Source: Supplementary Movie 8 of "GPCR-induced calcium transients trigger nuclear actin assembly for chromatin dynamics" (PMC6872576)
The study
The authors use live confocal imaging of mouse NIH3T3 fibroblasts to ask whether signals from outside the cell, and changes in intracellular calcium, affect actin in the nucleus, and whether the formin INF2 (an actin regulator) has a role.

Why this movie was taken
It shows the CRISPR control cells (empty vector, INF2 not deleted), for comparison with INF2 knockout cells given the same treatment. The cells stably express nAC-GFP (gray), an anti-actin nanobody with a nuclear localization sequence, which reports nuclear actin. They were also transfected with AC-mCherry-NES (red), an actin probe with a nuclear export signal, which reports cytoplasmic actin; red brightness differs between cells. Cells with both probes were the ones counted. The calcium ionophore A23187 (750 nM), used to raise intracellular calcium, was added at time zero. Left panel: gray channel alone; right panel: gray and red merged, same field. One frame every 5 s; clock in min:s, 00:00 to 03:10. Scale bar 20 µm.

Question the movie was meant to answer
Does the distribution of either actin probe change after the ionophore is added, and if so where, when, for how long and in which cells?

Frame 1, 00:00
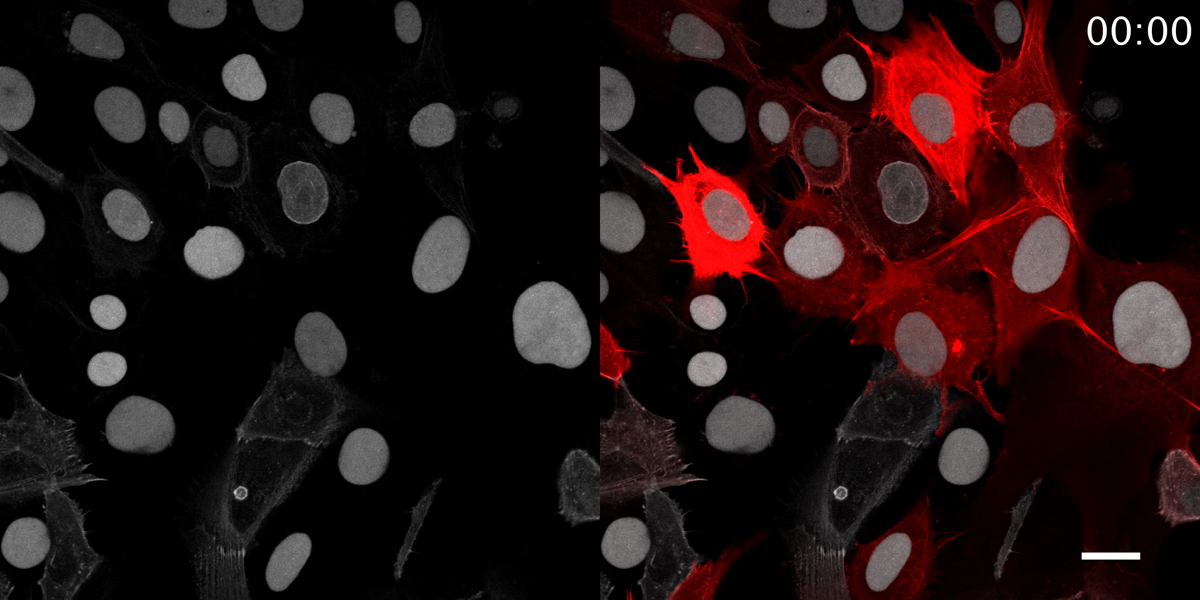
These fibroblasts keep actin in two compartments separated by the nuclear envelope. Cytoplasmic actin builds stress fibres, cortex and protrusions, while nuclear actin is normally mostly monomeric, entering through importin-9 (the usual model adds cofilin, which recent biochemistry disputes, PMC12860355) and leaving with profilin through exportin-6. Formins such as INF2, still present in these control cells, nucleate and elongate filaments. In other work, calcium activates INF2, much of which sits on the ER, a membrane continuous with the outer nuclear envelope. The ionophore A23187 carries calcium across membranes, so it tests whether calcium alone, without a receptor signal, can reorganise either pool.

At the moment of addition the cells look essentially at rest. In most nuclei nAC-GFP is smooth and even, as expected if little filamentous actin is present, although the probe alone does not count monomers. AC-mCherry-NES marks stress fibres and spiky cell edges, with no consistent perinuclear ring.

One central nucleus already has a nAC-GFP rim and thin internal strands, so it is a poor baseline. A few cells carry nAC-GFP in the cytoplasm with little in the nucleus, probably because the probe is poorly retained there. They are useful: two that abut below centre show a bright cortical line along their shared border and a dim interior, so they report cytoplasmic actin free of nuclear signal.

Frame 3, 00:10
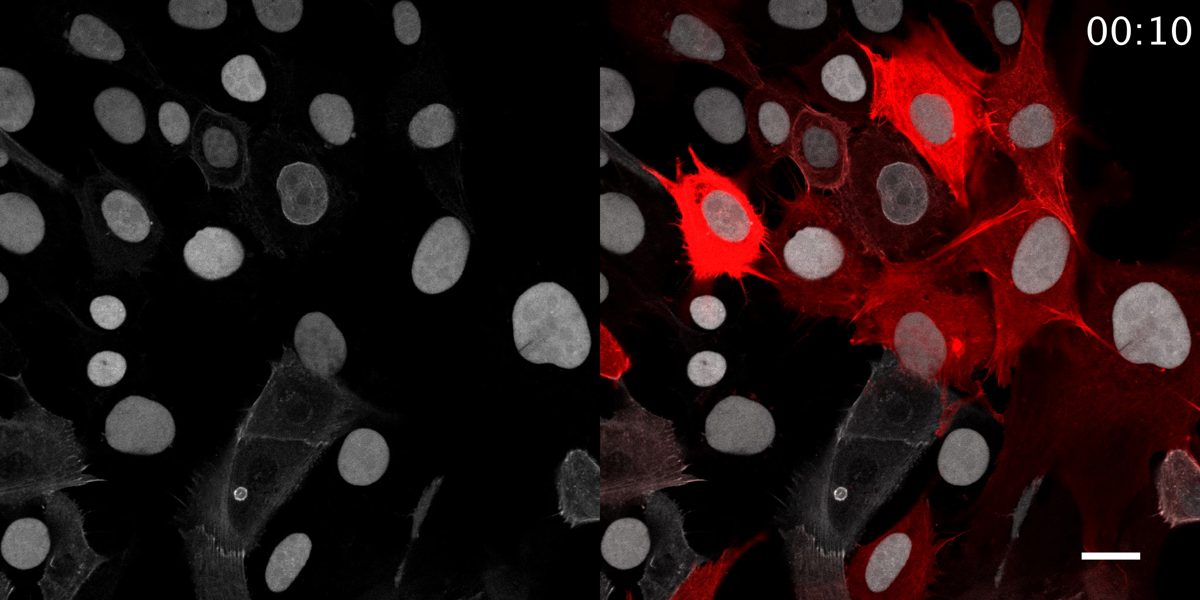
Between 5 and 10 s, several nuclei go from smooth to patchy, which may be the earliest nuclear response but is not yet clear filament assembly. At 5 s nAC-GFP still matched baseline. By 10 s it is mottled in the small upper-central nucleus, the upper-left nucleus, the nucleus just below the field's centre and the elongated one at the bottom, while many others stay even. Calcium entry through the ionophore can take only seconds, so probe beginning to move onto new filaments would fit.

A small focus shift contributes: the plane has sunk slightly toward the base of the cells. AC-mCherry-NES strengthens overall and speckles the nucleus just below centre, as if cytoplasm beneath it were in view, and the largest nucleus shows a dark crease and pockets, probably an envelope groove, nucleoli or dense chromatin. Stress fibres and edge spikes are not lost.

In the paired cells with cytoplasmic nAC-GFP, the shared border is somewhat fainter than at the start, though still distinct. No cell has clearly gained a perinuclear AC-mCherry-NES ring or a new nAC-GFP rim.

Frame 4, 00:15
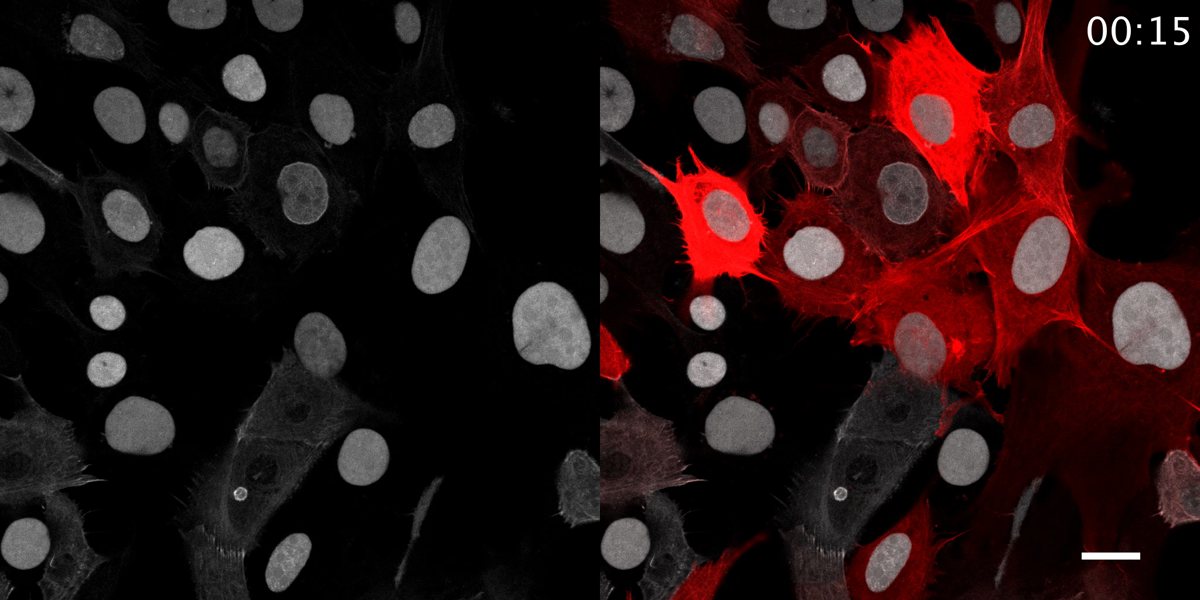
The cells have probably begun to reorganise actin in both compartments. In the paired cells below centre, the nAC-GFP line along their shared border breaks up while their cytoplasm beside the nucleus brightens by about a fifth in 5 s, so the nucleus starts to stand out as a dark hole. Actin appears to be leaving the cortex and filling the cell interior. In the central cell, the peripheral beads and fibres of AC-mCherry-NES thin as its cytoplasm gains signal.

Nuclei join in unevenly. The upper-left and bottom elongated nuclei gain bright nAC-GFP patches and short strands, and the small upper-central one is more mottled, whereas several large nuclei stay even.

The focal plane has sunk further toward the cell base, which sharpens stress fibres and spikes. That should make borders and adhesions clearer, so it does not readily explain a disappearing border. In other cell types, calcium disassembles cortical actin within seconds while INF2 builds filaments on the ER (PMC5140269); this fits, but calcium is not measured here. No discrete perinuclear ring is present yet.

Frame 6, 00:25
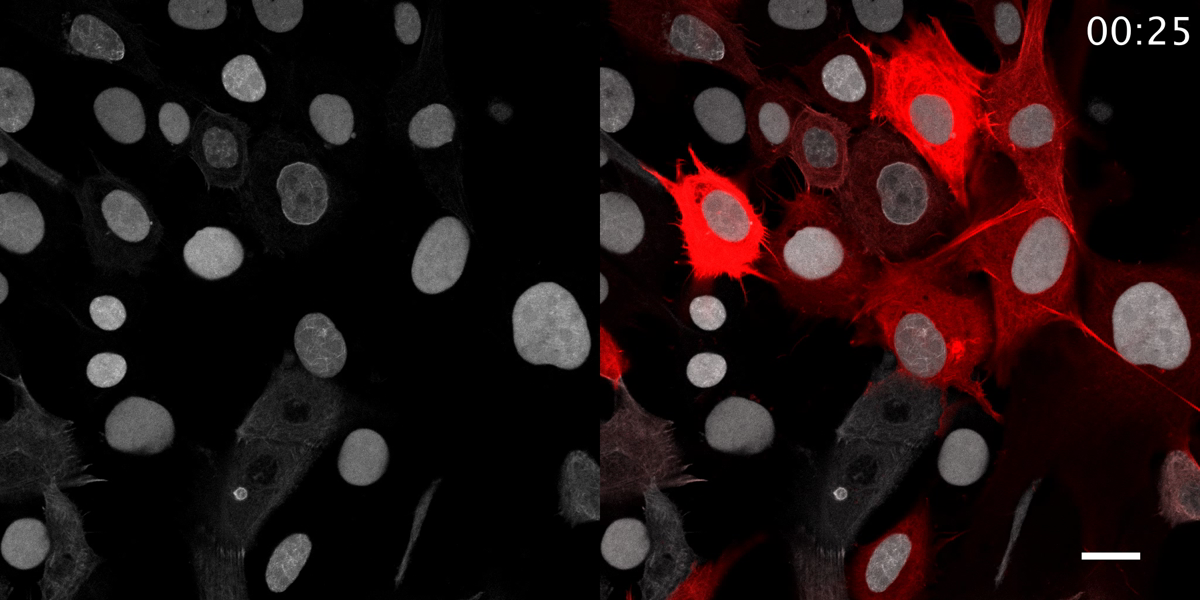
A subset of nuclei is now assembling actin filaments, and the cytoplasm of several cells changes with them. The nucleus just below the field's centre, smooth at the start and faintly streaked at 20 s, carries a network of fine nAC-GFP strands. The small upper-central nucleus is granular with a sharper edge, the bright nucleus near the top is streaked, and the upper-left and bottom elongated nuclei have bright strands and patches. Many others, including the largest, stay fairly even, so the response differs from cell to cell.

The paired cells have lost their bright shared border, and a diffuse fibrous nAC-GFP haze fills their cytoplasm around dark nuclei. The central cell has lost most of its peripheral AC-mCherry-NES fibres and gained a finer interior meshwork. Cortical loss together with interior assembly is the calcium-driven actin reset described in other cells (PMC5140269).

The plane has risen, which fades basal fibres and may add some strands, and the bright patch in the web-bearing nucleus overlaps AC-mCherry-NES, so it may be cytoplasm in a fold. In the brightest upper cell, stronger signal around the nucleus may only be thicker cytoplasm; no discrete ring is clear.

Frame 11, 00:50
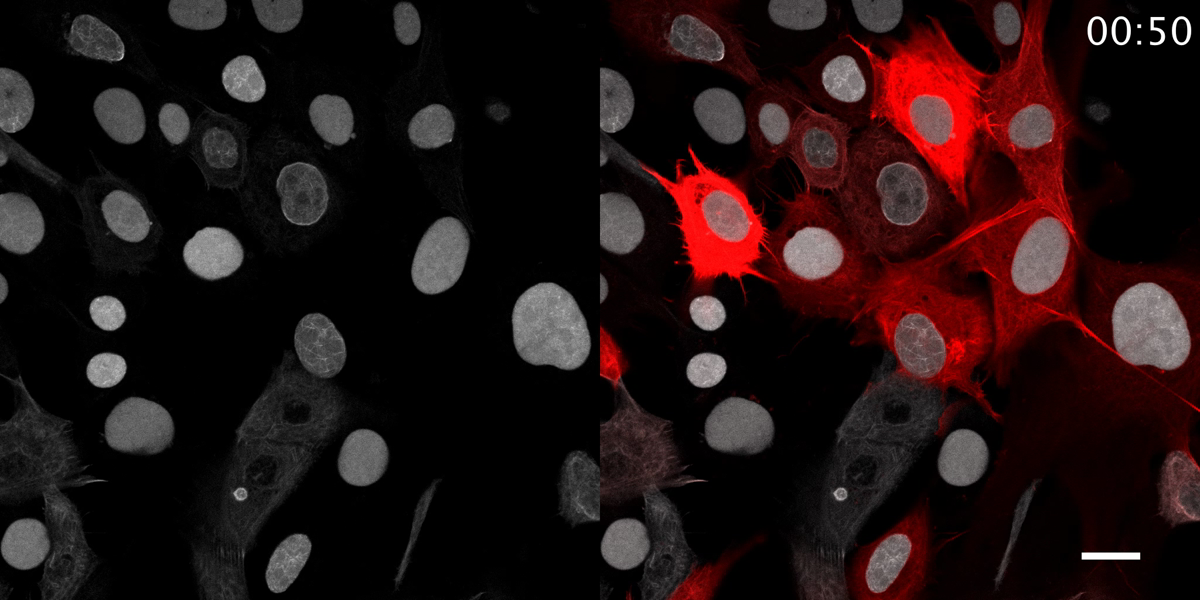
The cells sustain and slowly strengthen the response from 25 to 50 s, and the almost constant focal plane makes this a good test. The nucleus just below centre keeps its nAC-GFP network in every frame with only slight rearrangement. The upper-left nucleus gains a progressively sharper rim with strands inside, and the small upper-central, bright upper and bottom elongated nuclei stay textured. Filaments gathered at the rim would fit growth near the envelope, but this spacing in time cannot show where they start.

In the cytoplasm, the paired cells' nAC-GFP keeps rising around nuclei that look darker, while the border between them stays absent. The compact AC-mCherry-NES spot beside the web-bearing nucleus has opened into curled bundles, and the small upper-central cell draws AC-mCherry-NES closer to its nucleus.

One upper-right nucleus has only a small bright spot on its edge, and most large nuclei remain even. No cell shows a complete perinuclear ring, although in other cells ionophore produces such rings within about a minute (PMC5140269).

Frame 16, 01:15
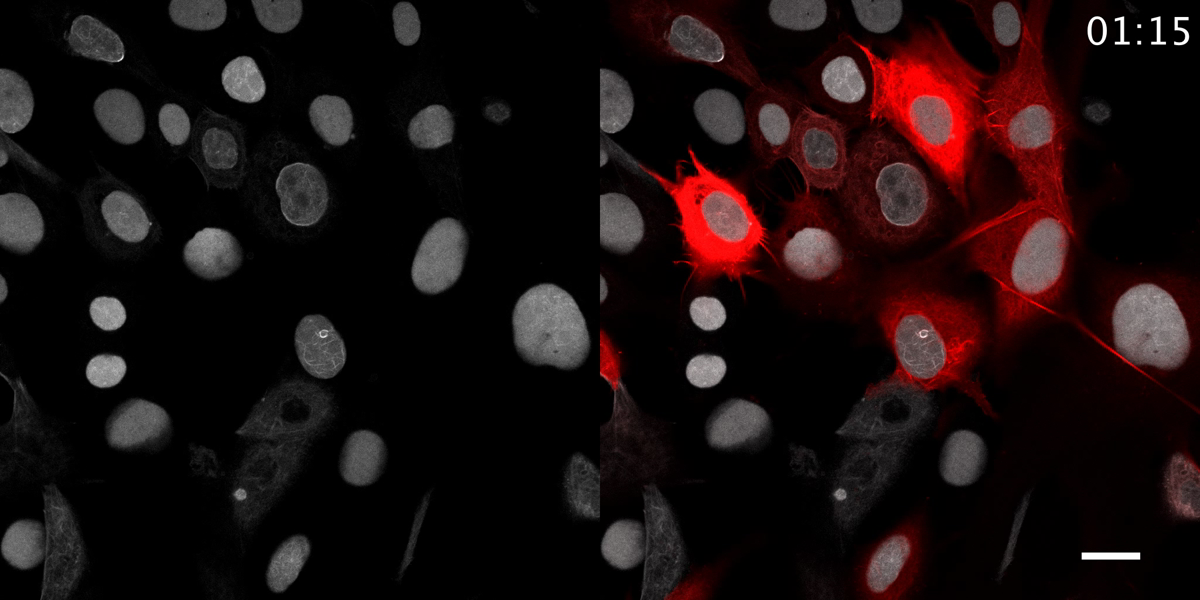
The responding cells are close to their strongest reorganisation. From 50 s to 1:10 the nuclear networks persist, the upper-left nucleus keeps a bright nAC-GFP rim, and the paired cells' cytoplasm shows filament bundles around still darker nuclei with no bright border between them. The large even nuclei and the main stress fibres hardly change, so the response remains confined to some cells.

The abrupt step at 1:15 is mainly a higher optical plane, reached during the scan: flat regions and basal fibres fade while several rounded nuclei lose one side of their nAC-GFP. The small bright loop now inside the nucleus below centre probably lay above the earlier plane. A fainter AC-mCherry-NES loop coincides with it, which suggests actin around an envelope invagination, or some signal crossover, more than a purely nuclear filament.

AC-mCherry-NES looks concentrated around the nuclei of the brightest upper cell and the cell below centre. Thicker cytoplasm at this height can explain most of that, so the perinuclear gain is better judged in the paired cells, where it preceded the focus step.

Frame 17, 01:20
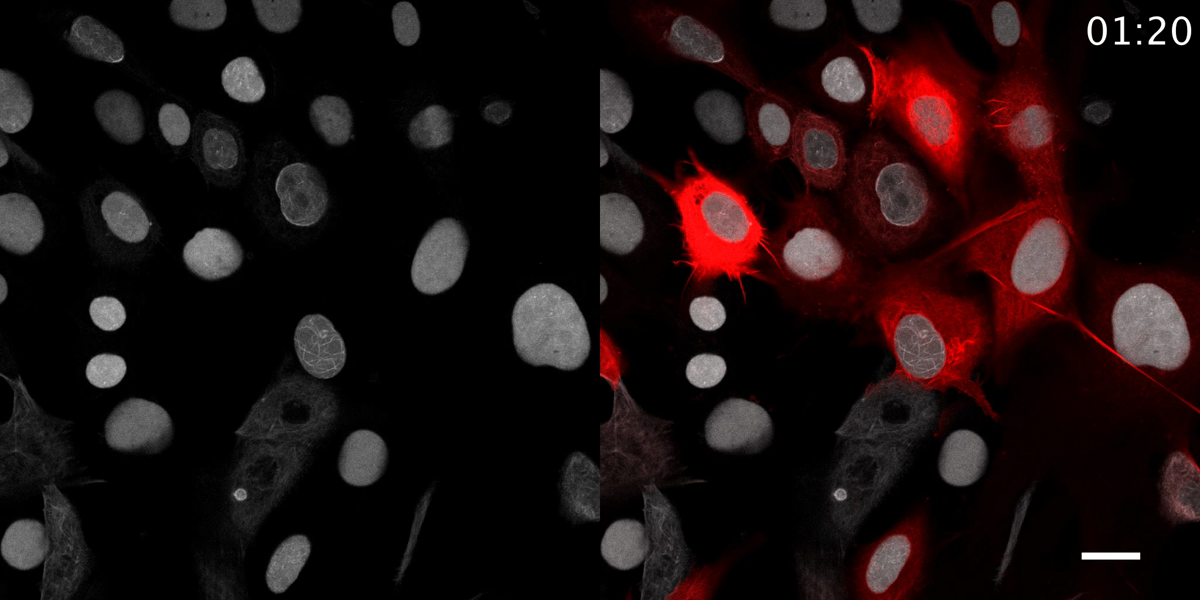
The web of nuclear filaments in the cell just below centre is real polymer seen at a favourable height. Its nAC-GFP strands now form a bold net of long, curved filaments around dark spaces, probably nucleoli or dense chromatin, while the loop from 1:15 dims. The greater boldness comes mostly from the raised plane, but the nucleus was smooth at time zero and has carried strands since 25 s, so standing envelope folds are a poorer explanation than filaments that formed after ionophore addition. Calcium-activated INF2 is one possible driver.

The plane is still high, especially in the upper part of the field: nuclei there lose area and AC-mCherry-NES speckles over two of them, as near their upper surface. Peripheral loss in the brightest upper cell fits that too.

The curled AC-mCherry-NES bundles beside the web-filled nucleus persist. The small upper-central cell shows AC-mCherry-NES close around its nucleus, a partial perinuclear gain that this higher plane exaggerates. The paired cells still lack their bright border. No cell has a complete, sharp perinuclear ring.

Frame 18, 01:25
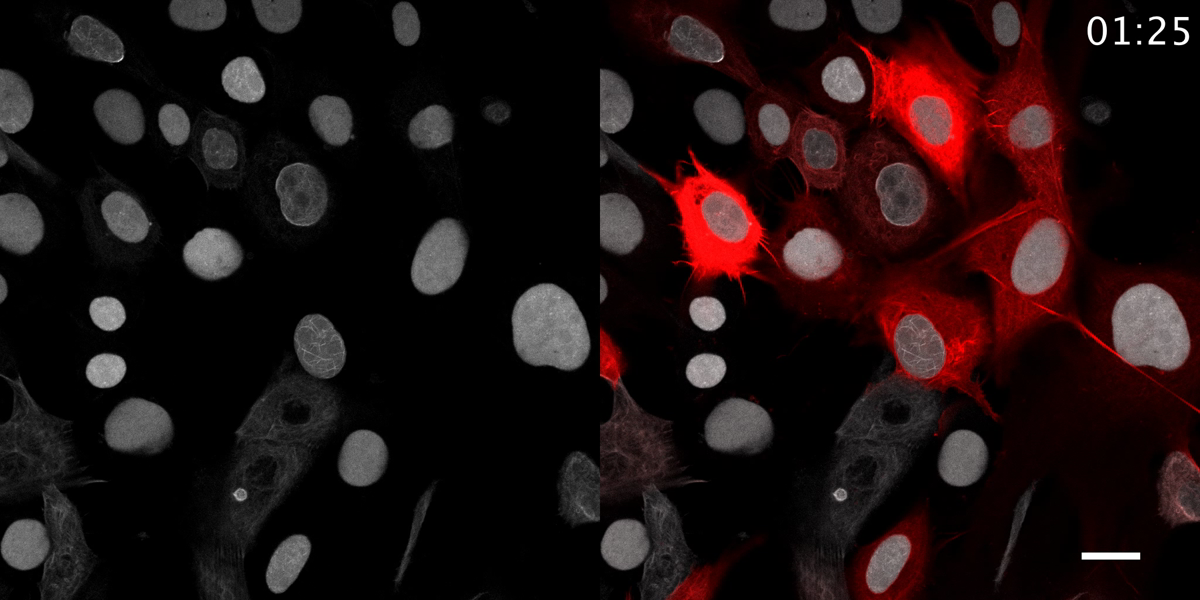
The responding cells keep their reorganised actin while the plane settles back. In the brightest upper cell, AC-mCherry-NES again fills the flank and its fine edge fibres, and the speckle over its nucleus clears; the upper-right cell regains fine fibres and a fuller nuclear outline. Recovery of fibres and nuclear profiles together within 5 s is best explained by focus, so the loss in those cells at 1:15 was not cortical disassembly.

The paired cells below centre behave differently. Their shared nAC-GFP border does not come back with focus, and bundles still fill the cytoplasm around very dark nuclei, so there the shift from cortex to interior is genuine and continuing.

In the nucleus just below centre, the nAC-GFP web stays filamentous, but the loop has gone and different strands stand out, as in another slice through the same network. The curled AC-mCherry-NES bundles beside it persist without encircling the nucleus. The upper-left and small upper-central nuclei remain textured; most other nuclei stay even.

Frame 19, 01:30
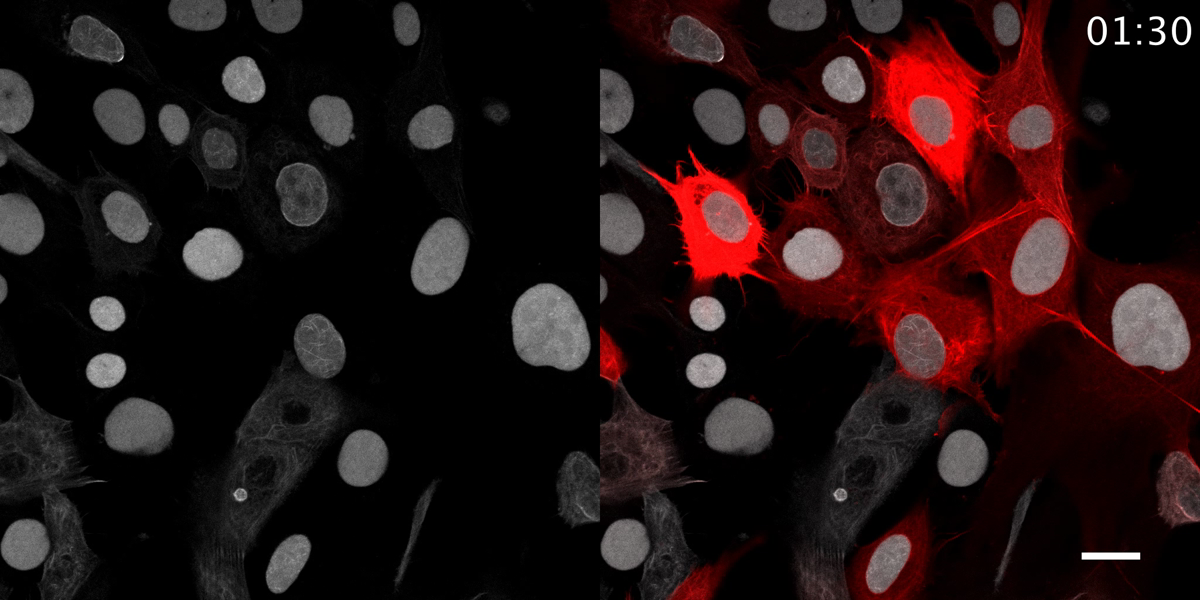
The reorganised actin persists as the plane settles further toward the base. AC-mCherry-NES sharpens along stress fibres and edge spikes in several neighbouring cells together, which points to focus. Even so, the paired cells' shared nAC-GFP border remains absent, and fibrous signal still surrounds their dark nuclei.

In the nucleus just below centre, nAC-GFP strands become fainter and fewer, but a long strand across the lower half persists. Much of the bold web probably lies above this plane; some disassembly is possible but not shown. The upper-left nucleus again shows a bright rim and internal strands now that its full outline is back, and the small upper-central nucleus stays patchy.

The central cell shows curled AC-mCherry-NES bundles and a fine meshwork through its cytoplasm, with its peripheral fibres still reduced. These bundles were absent at time zero at a comparable plane, so they probably formed during the response rather than merely coming into view. A complete perinuclear ring is still missing.

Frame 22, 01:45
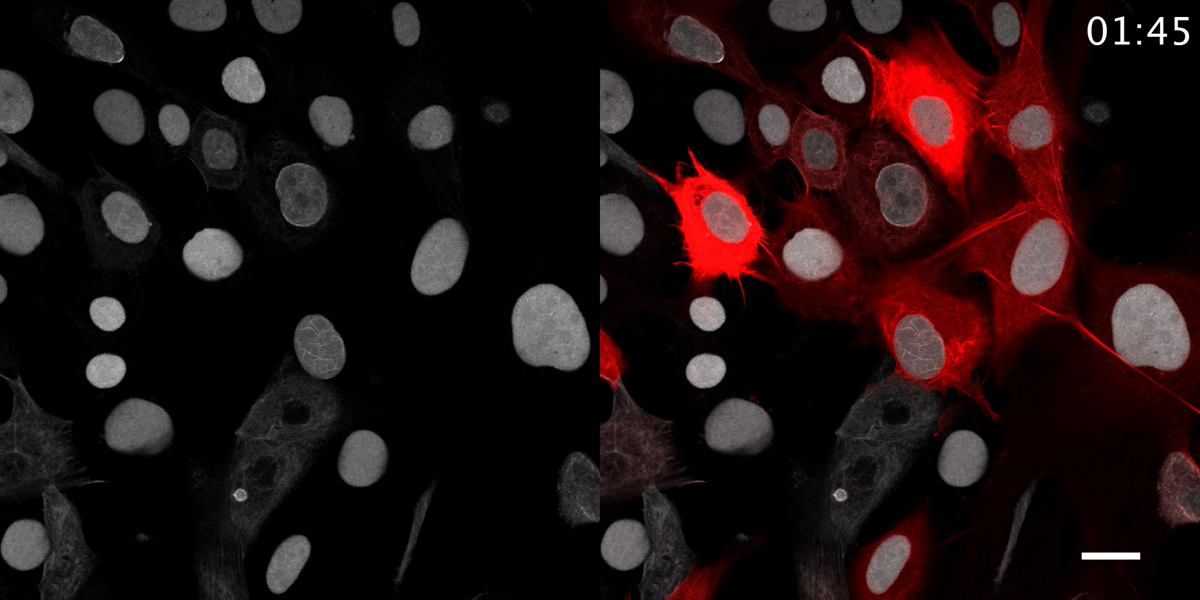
The response continues at 1:45 but no longer runs in step between cells. In the nucleus just below centre, nAC-GFP strands stay modest through 1:35, then stand out as a branching web at 1:40 and 1:45. They were also bold at 1:20 and weaker at 1:30, so their prominence follows the height of the plane while the network itself persists. The small upper-central nucleus remains textured but less so than at 1:10, and the internal strands of the upper-left nucleus are fading although its rim remains, so filament loss may be starting there.

The paired cells still hold their cytoplasmic meshwork around dark nuclei, with no bright border between them. The curled AC-mCherry-NES bundles beside the web-bearing nucleus and in the central cell also persist.

By 1:45 the plane has risen again: AC-mCherry-NES dims at the brightest upper cell's periphery, and basal fibres weaken. Rounded nuclei lose some margin, and AC-mCherry-NES overlaps one side of the central nucleus, so changes in its old rim cannot be read as loss.

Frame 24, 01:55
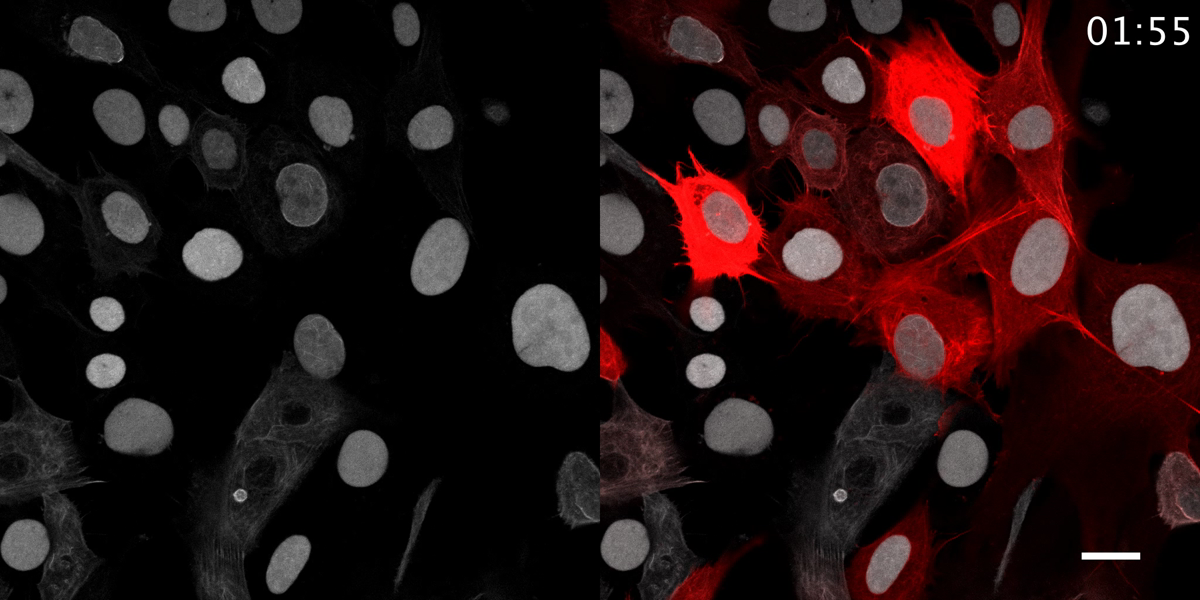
Cortical actin is beginning to return in the paired cells below centre. A thin nAC-GFP line reappears along their shared border at 1:55, while the bundles and mesh in their cytoplasm remain and the nuclei are still dark. Falling focus contributes, since AC-mCherry-NES sharpens along stress fibres and edge spikes in neighbouring cells in the same step, but at 1:30, with many nuclei showing similar profiles, no such line was visible. The reset is therefore probably starting to reverse.

In the nucleus just below centre, the nAC-GFP web stays clear through 1:50, then fades to a few thin strands at 1:55. The lower plane explains part of this. The upper-left nucleus keeps its rim but has lost most of its internal strands.

The central nucleus keeps its long-standing rim, with dark pockets, probably nucleoli. Its cytoplasmic curls, and the bundles beside the web-bearing nucleus, persist without forming a complete perinuclear ring; saturation in the two brightest cells could hide a weak one.

